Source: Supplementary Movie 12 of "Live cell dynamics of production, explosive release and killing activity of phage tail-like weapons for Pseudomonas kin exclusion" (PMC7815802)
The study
The authors film two closely related strains of the soil bacterium Pseudomonas protegens, CHA0 and Pf-5, on agarose patches to study R-tailocins, phage tail-like particles encoded in the CHA0 genome, and their role in competition between kin.

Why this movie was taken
It is one of the direct confrontations of the two strains. The CHA0 mutant Δtail2ΔmyoΔsiph (labelled "T1") can make only tailocin #1 of the four predicted viral particles. It carries no fluorescent label here and appears dark. Pf-5 expresses mTurquoise2 (blue). The tailocins themselves are not labelled. Left panel: phase contrast with the blue channel overlaid; right panel: blue channel alone, same field. Epifluorescence, 100x objective, one image every 5 min, clock from 0 to 475 min at upper right. The scale bar is 5 µm in the companion movies; its length is not stated for this one. Whether CHA0 was pretreated with mitomycin C, a DNA-damaging inducer, is not stated for this movie.

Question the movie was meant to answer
What happens over time to the Pf-5 cells at different positions in the field when they share it with CHA0 cells able to make only tailocin #1?

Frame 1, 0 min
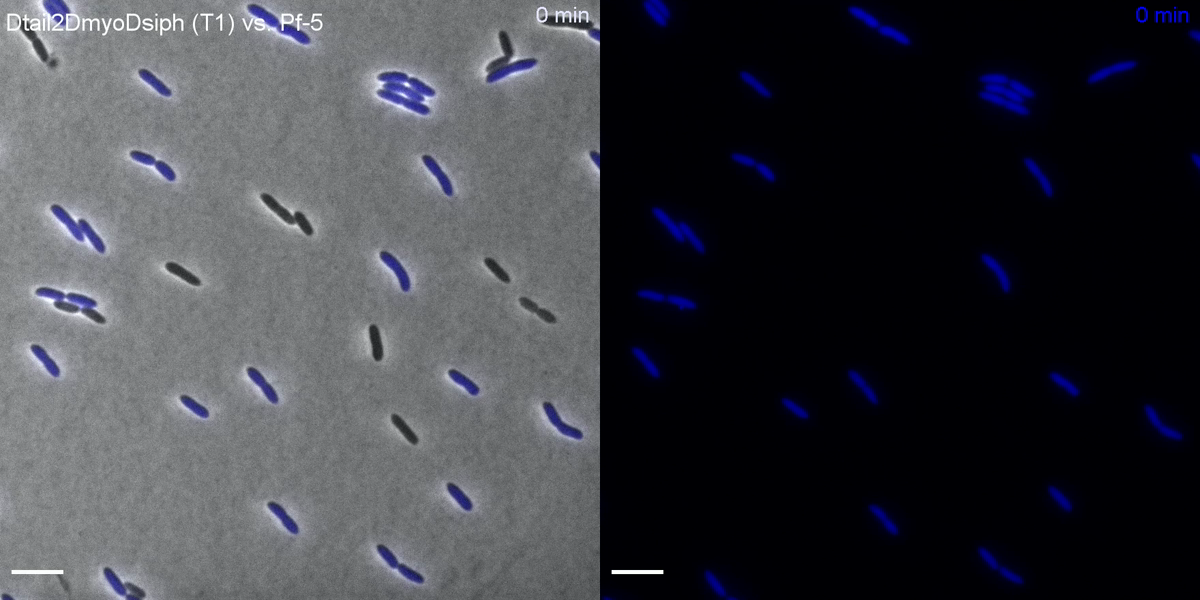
Two kin strains of *Pseudomonas protegens* share an agarose surface, and the experiment asks whether one can kill the other with a single weapon. CHA0 here can make only tailocin #1, a headless, contractile phage-tail-like particle. In other pseudomonads, DNA damage switches on tailocin genes, and the producer releases its particles by lysing itself, so each attacker that fires dies. Released R-tailocins diffuse, bind surface sugars (usually lipopolysaccharide) on susceptible cells, then contract and drive a tube through the envelope, collapsing the membrane potential. The particles are invisible here, so their action must be inferred from CHA0 lysis and from the timing and position of any Pf-5 death. mTurquoise2 helps, because an intact Pf-5 cell should retain it and a ruptured one should lose it.

At the start, Pf-5 outnumbers CHA0, and its cells look intact, each evenly filled with mTurquoise2. Mid-cell constrictions and paired cells in both strains suggest they were recently growing and dividing. Some Pf-5 cells touch CHA0, while others, such as the tight cluster in the upper field, lie several cell lengths away, giving a range of distances to compare. A few CHA0 cells look paler in phase contrast, possibly from lost cytoplasm, but no lysis can be identified from this single frame.

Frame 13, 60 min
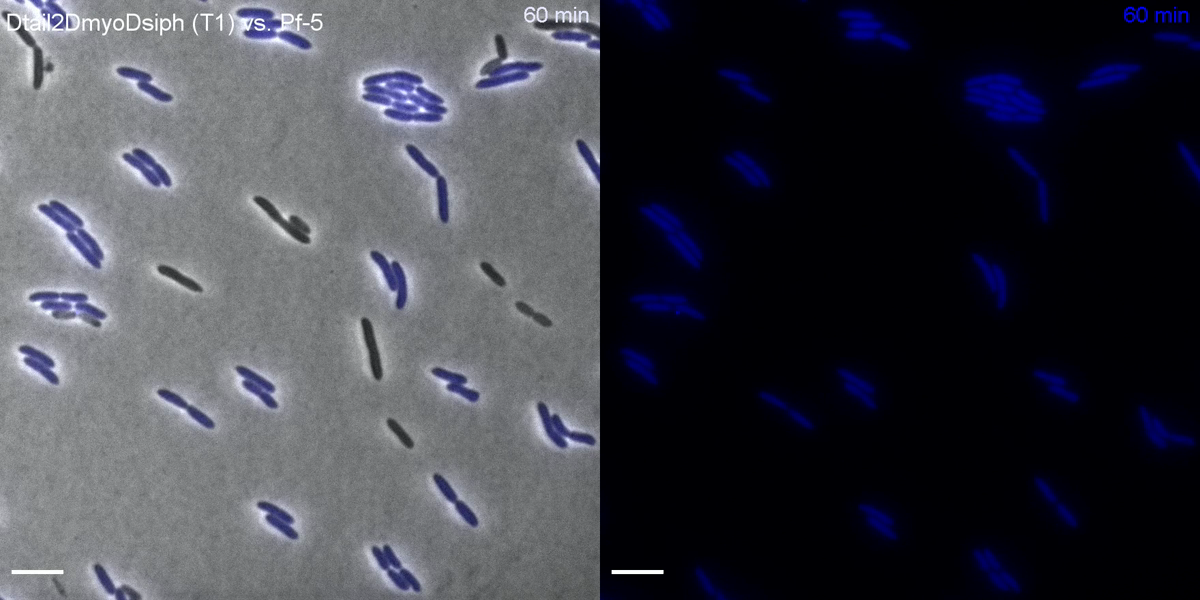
Pf-5 is growing freely: over the hour most cells have elongated, divided and begun forming microcolonies, so isolated rods are now pairs and the upper cluster has roughly doubled. This includes Pf-5 beside CHA0, such as the left-hand group, where two cells have become about four. No Pf-5 lysis is visible, so contact with CHA0 alone has not stopped them, as expected if the weapon must first be released.

CHA0 splits into growers and non-growers. The central cell has lengthened by about 80% and the left-hand one by about 30%, both without separating, and the upper-left cell has lengthened too. Others that began at a similar length, including the pale constricted pair, have not grown. Delayed division would fit an SOS response to DNA damage, in which bacteria block septation and can induce tailocin genes, but pretreatment is unstated. The CHA0 cells touching Pf-5 in the left and upper-right groups slowly turn paler, so they may be losing cytoplasm. No CHA0 cell clearly bursts, so tailocin release is not yet evident.

The mTurquoise2 dimming appears late and across all Pf-5 at once while the cells remain intact, so it probably reflects focus or illumination rather than leakage.

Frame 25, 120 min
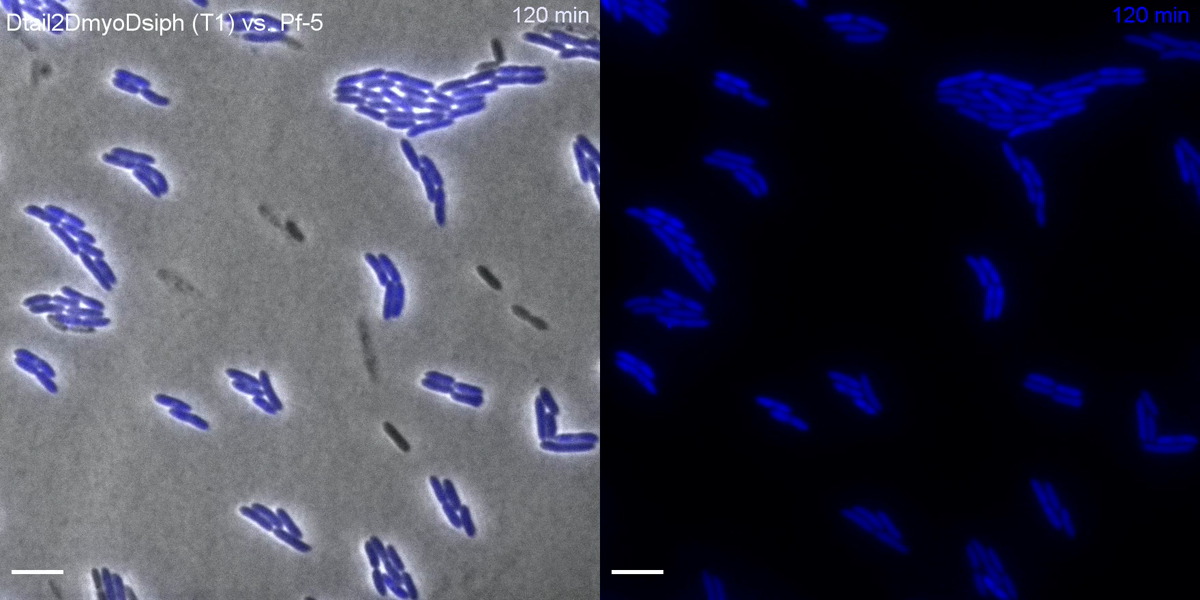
CHA0 has begun to lyse, so tailocin #1 could now be released. The cells that had been growing burst one after another: the long cell of the upper central pair between 95 and 100 min, the upper-left cell by 110 min, the left-hand and central long cells by 115 min, and two long cells lying against the upper-right Pf-5 group by 120 min. Most pass from a dense rod to a faint ghost within a single 5-min step, as expected if lysis enzymes breach the envelope after cytoplasmic build-up; phage-type holin and endolysin are probable. The central cell did form a mid-cell constriction before bursting, so its division was delayed rather than fully blocked. The non-growing CHA0 cells remain unlysed, perhaps too inactive to complete the program.

The first Pf-5 losses follow within minutes, but only at the margins of the field. One cell of the top-edge group collapses to a faint remnant between 100 and 105 min, and two cells of the lower-left corner group lose mTurquoise2 by 115 min while staying rod-shaped. The corner group is far from every burst in view, so an unseen CHA0 source is possible; the collapsed cell looks more like a CHA0 ghost, so self-lysis by a Pf-5 prophage is another explanation. Pf-5 elsewhere keeps its marker and grows. The field-wide brightening is not a local response to lysis.

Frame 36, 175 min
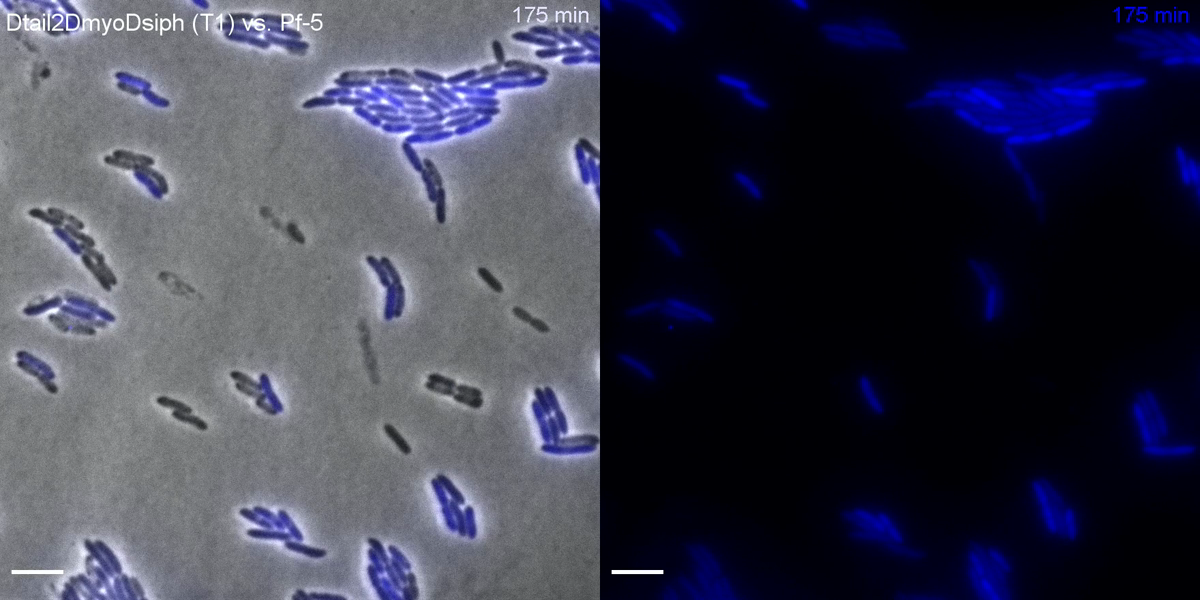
Pf-5 killing now spreads through the field, reaching the groups around the CHA0 ghosts about 10 to 60 minutes after the bursts, as expected if released tailocin #1 diffuses and binds them. The isolated lower-left pair loses mTurquoise2 at 125 and 130 min, then cells go dark in the left-hand groups, two of the central foursome lose most of theirs by 160 min, and the right-hand foursome empties between 155 and 175 min. The emptied cells stay dark or grey rods, unlike the CHA0 ghosts. Loss is usually abrupt, but a weak remainder can linger, as in those two central cells. mTurquoise2 tolerates acid well (pKa 3.1; PMC6508812), so leakage through a damaged envelope is likelier than quenching. Rupture probably follows membrane depolarisation.

Neighbours in one group die at different times, suggesting chance hits or unequal exposure. In the upper colony, losses are mainly along the outer upper edge while the interior keeps its marker, perhaps because outer cells intercept particles. The two remaining central cells have barely grown and one has dimmed more than the field-wide change explains, so damage may precede full leakage. Lower groups still grow. Other contents released by CHA0 cannot be excluded.

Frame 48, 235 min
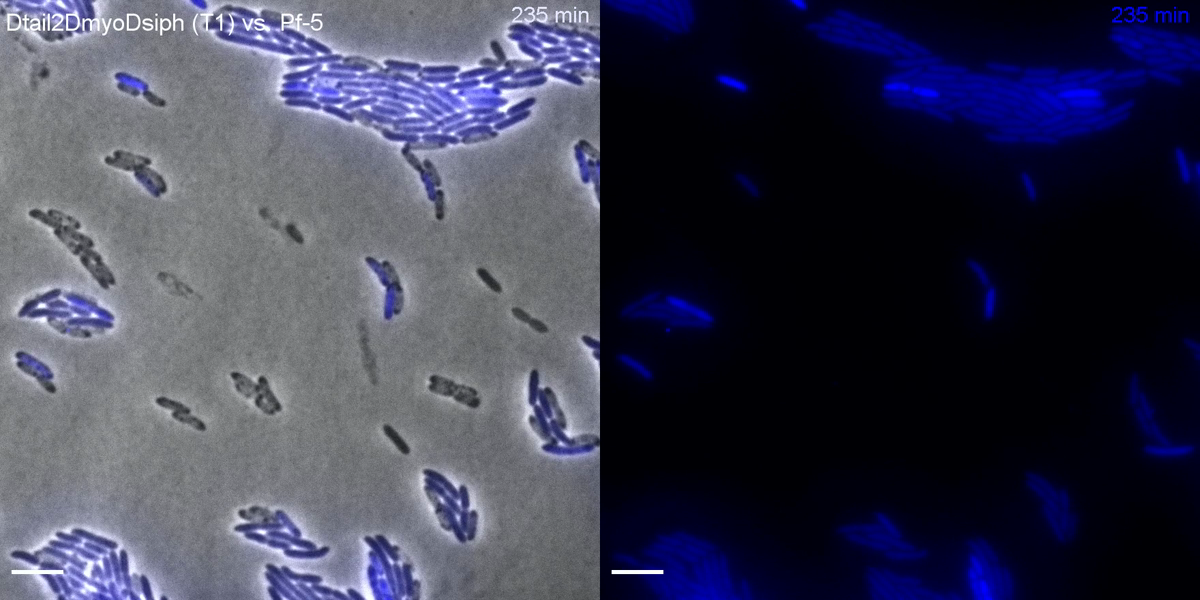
Pf-5 killing continues, but its outcome now depends on the group. In the small groups near the burst CHA0 cells, the last intact cell of the lower-left group empties by about 180 min and that of the larger left-hand group by 200 min, after first dropping to a weak level for some 15 min. In the upper-left group the last labelled cell loses about half its mTurquoise2 between 190 and 200 min and then keeps the rest, so leakage can apparently stall. The chain below the upper colony loses cells one at a time, while the two remaining central cells hold on without growing. No further CHA0 burst is evident, and the short cells remain unchanged, so these late deaths probably reflect persistent particles or slow failure after earlier hits.

The upper and lower-left colonies meanwhile keep expanding. In the upper colony, losses now also occur along the lower edge, so the earlier upper-edge bias was incomplete; the interior divides, perhaps shielded by outer cells that bind particles.

Several Pf-5 cells, in the small groups and the upper colony, hold more mTurquoise2 than neighbours but barely grow, and some then empty abruptly. Arrested growth would stop dilution of the stable protein, so they may be damaged before leaking, though slow-growing survivors would look the same.

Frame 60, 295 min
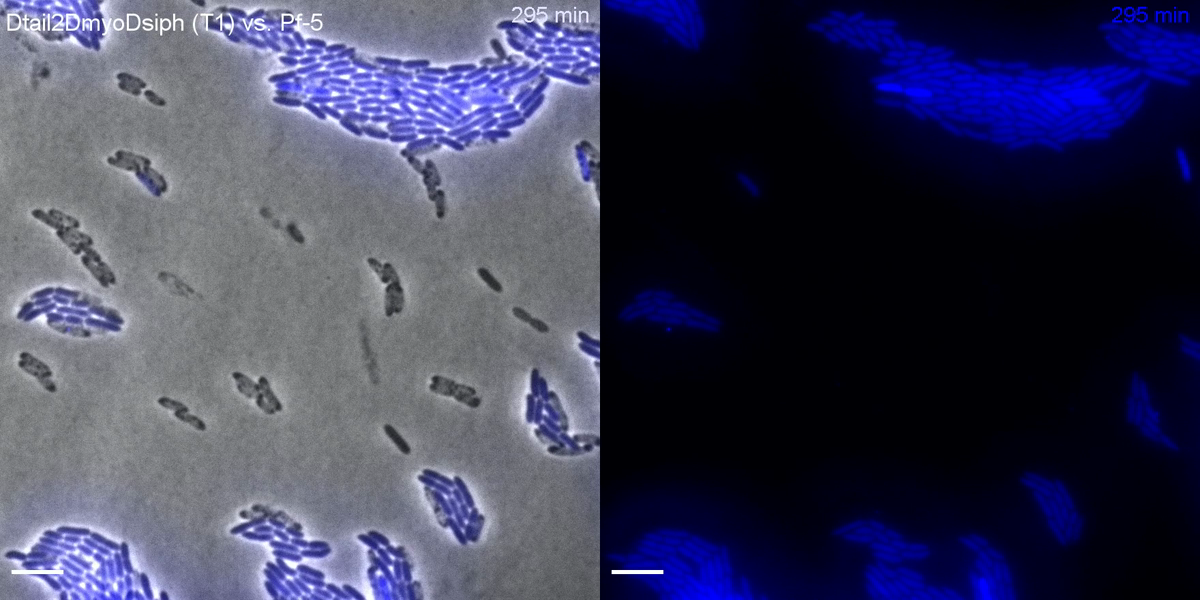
Pf-5 is splitting into doomed stragglers and growing survivors. Most small groups near the CHA0 bursts now lose their last intact cells. The far-left pair's remaining cell empties by 240 min, the central foursome's two by 255 and 270 min, the chain cell by 260 min and the upper-left cell by 280 min. The last central cell still holds faint mTurquoise2 at 265 min, consistent with leakage spread over minutes.

Several victims were the marker-rich, barely growing cells, including those on the upper side of the left colony at 245 min and one in the right-hand lower group. This supports damage before rupture, although similar cells in the upper colony and at the right edge still persist.

Elsewhere the colonies expand, and even the left and lower-right groups grow around their dead members, with few new losses among growing cells. No further CHA0 cell bursts, so free tailocin #1 is probably running out through dilution or binding to live cells and debris. The late deaths are then probably delayed effects of earlier hits. Survivors may have escaped hits or may tolerate them; growth alone cannot distinguish these.

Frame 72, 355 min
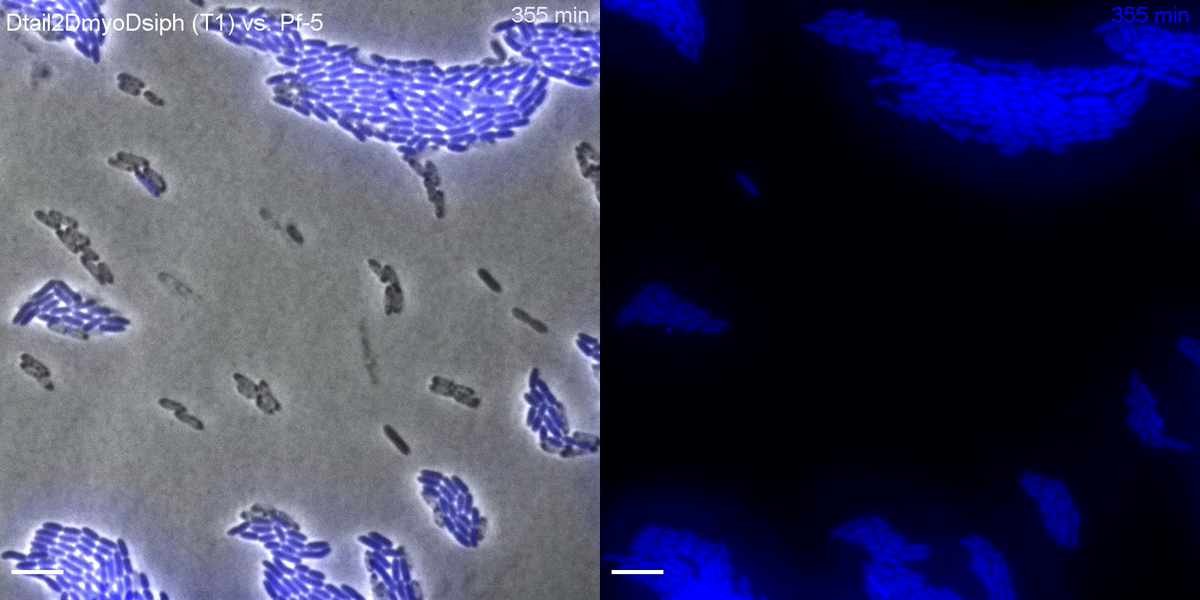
Killing is now nearly over, and the surviving Pf-5 colonies are slowing down, the largest first. The main clear losses are marker-rich, barely growing cells: those at the left tip of the upper colony empty by 305 min, one in the bottom-edge colony at 330 min, and the right-edge cell holds its mTurquoise2 to 320 min, is faint at 325-330 min and gone by 335 min. This strengthens the case for damage before envelope failure, although the straggler in the upper-left group, already partly emptied, neither grows nor loses more. With no new CHA0 burst, these deaths, three hours or more after the last seen lysis, are probably delayed effects of earlier hits.

The labelled area of the large upper colony grows only about 5% over the hour, while the small left colony gains about 20% and keeps dividing. Many cells look shorter, suggesting they finish divisions without fully regrowing. Slowing that hits the densest colony first fits local depletion of nutrients or oxygen, with crowding possible, and does not look like tailocin damage, since the left colony lies closer to a ghost. Slower dilution of mTurquoise2 may contribute to the upper colony's brightening; focus also changes. The marker-rich patch inside that colony blends into its neighbours, so its fate is unclear.

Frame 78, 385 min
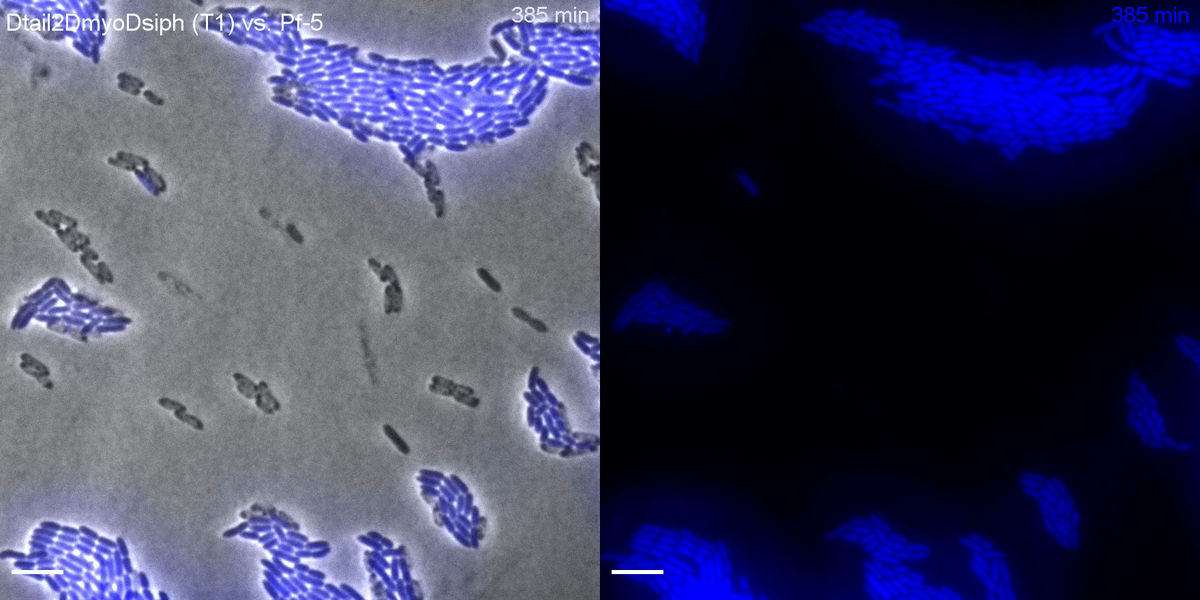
Killing has stopped in view, but Pf-5 growth has not stopped everywhere: over this half hour no Pf-5 cell clearly loses its mTurquoise2 and no CHA0 cell bursts. The large upper colony gains only about 2% in labelled area, while the small left colony gains about 9% and its cells continue to divide. Dense colonies therefore run down first, which fits local nutrient or oxygen depletion better than a lasting effect of tailocin hits; sublethal damage remains possible in single cells.

The straggler in the upper-left group still holds its remaining marker without growing, so partial leakage does not always run on to emptying within this time. It may be dormant, or depolarised with the breach resealed.

The dead Pf-5 cells remain rod-shaped hours after emptying, so their walls are probably largely intact, as expected if tailocins puncture the envelope without dissolving the wall. The fainter, collapsed CHA0 ghosts fit wall digestion during self-lysis. The short CHA0 cells remain dense and unchanged, apparently never having fired.

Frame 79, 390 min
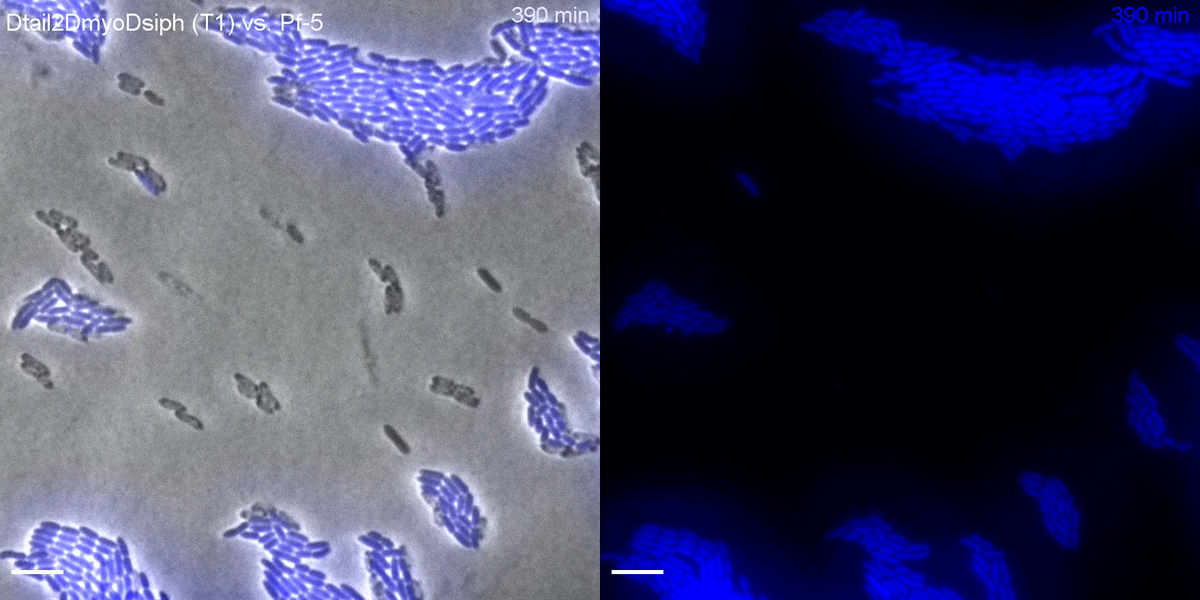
Little changes in the system over these five minutes: no Pf-5 cell clearly empties, no CHA0 cell bursts, and the colonies hold nearly the same outlines and cell arrangement. Five minutes is too short to show slow growth, so this view cannot tell the small left colony, still enlarging until now, from the nearly halted upper one.

The cell to watch is the straggler in the upper-left group. Its weak mTurquoise2 is unchanged, although the slightly softer focus makes it look paler. Whatever leak halved its marker earlier is therefore not progressing now, which points to a resealed or stalled breach rather than steady seepage, without showing that the cell is alive.

The intact CHA0 cells near the right-hand groups remain dense, and one keeps a mid-cell constriction without separating. They are probably metabolically inactive rather than about to lyse, so a fresh release of tailocin #1 looks unlikely.

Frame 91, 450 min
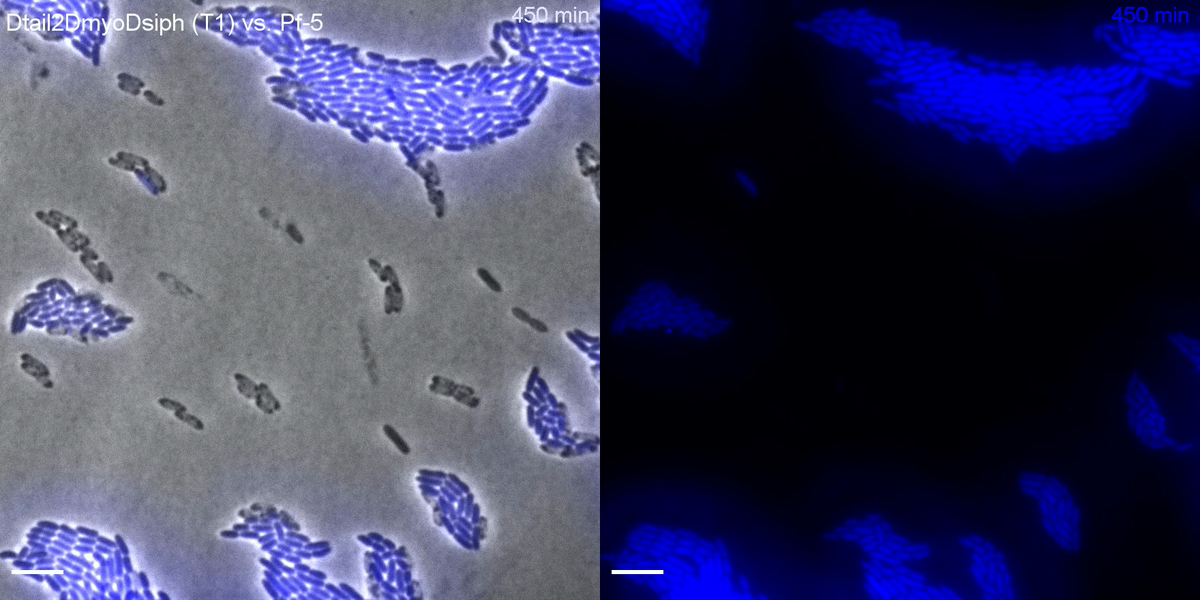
Pf-5 growth is winding down at different speeds in different colonies. Over this hour, about the time the upper cluster needed to double at the start, the upper colony gains only about 3% in labelled area. The small left colony still gains about 10%, and its cells divide into shorter ones, from roughly 24 to about 30. Cells in the right-hand colony also shorten. Dividing faster than they enlarge is how many bacteria enter stationary phase. Because the small, isolated colony lasts longest, local oxygen or nutrient depletion is likelier than tailocin hits. In a companion movie where CHA0 lacks tailocin #1, Pf-5 also slows after several hours, so the arrest does not need this weapon. Accumulated light damage could contribute.

The upper-left straggler keeps its weak mTurquoise2 throughout. Its envelope still holds the remaining protein, but that does not show it is viable.

No other Pf-5 cell clearly empties, and the intact CHA0 cells, including the constricted one, neither burst nor divide. This fits an early pulse of tailocin #1 whose delayed deaths have run out, leaving emptied groups near the early CHA0 bursts and surviving colonies that had outgrown their losses.

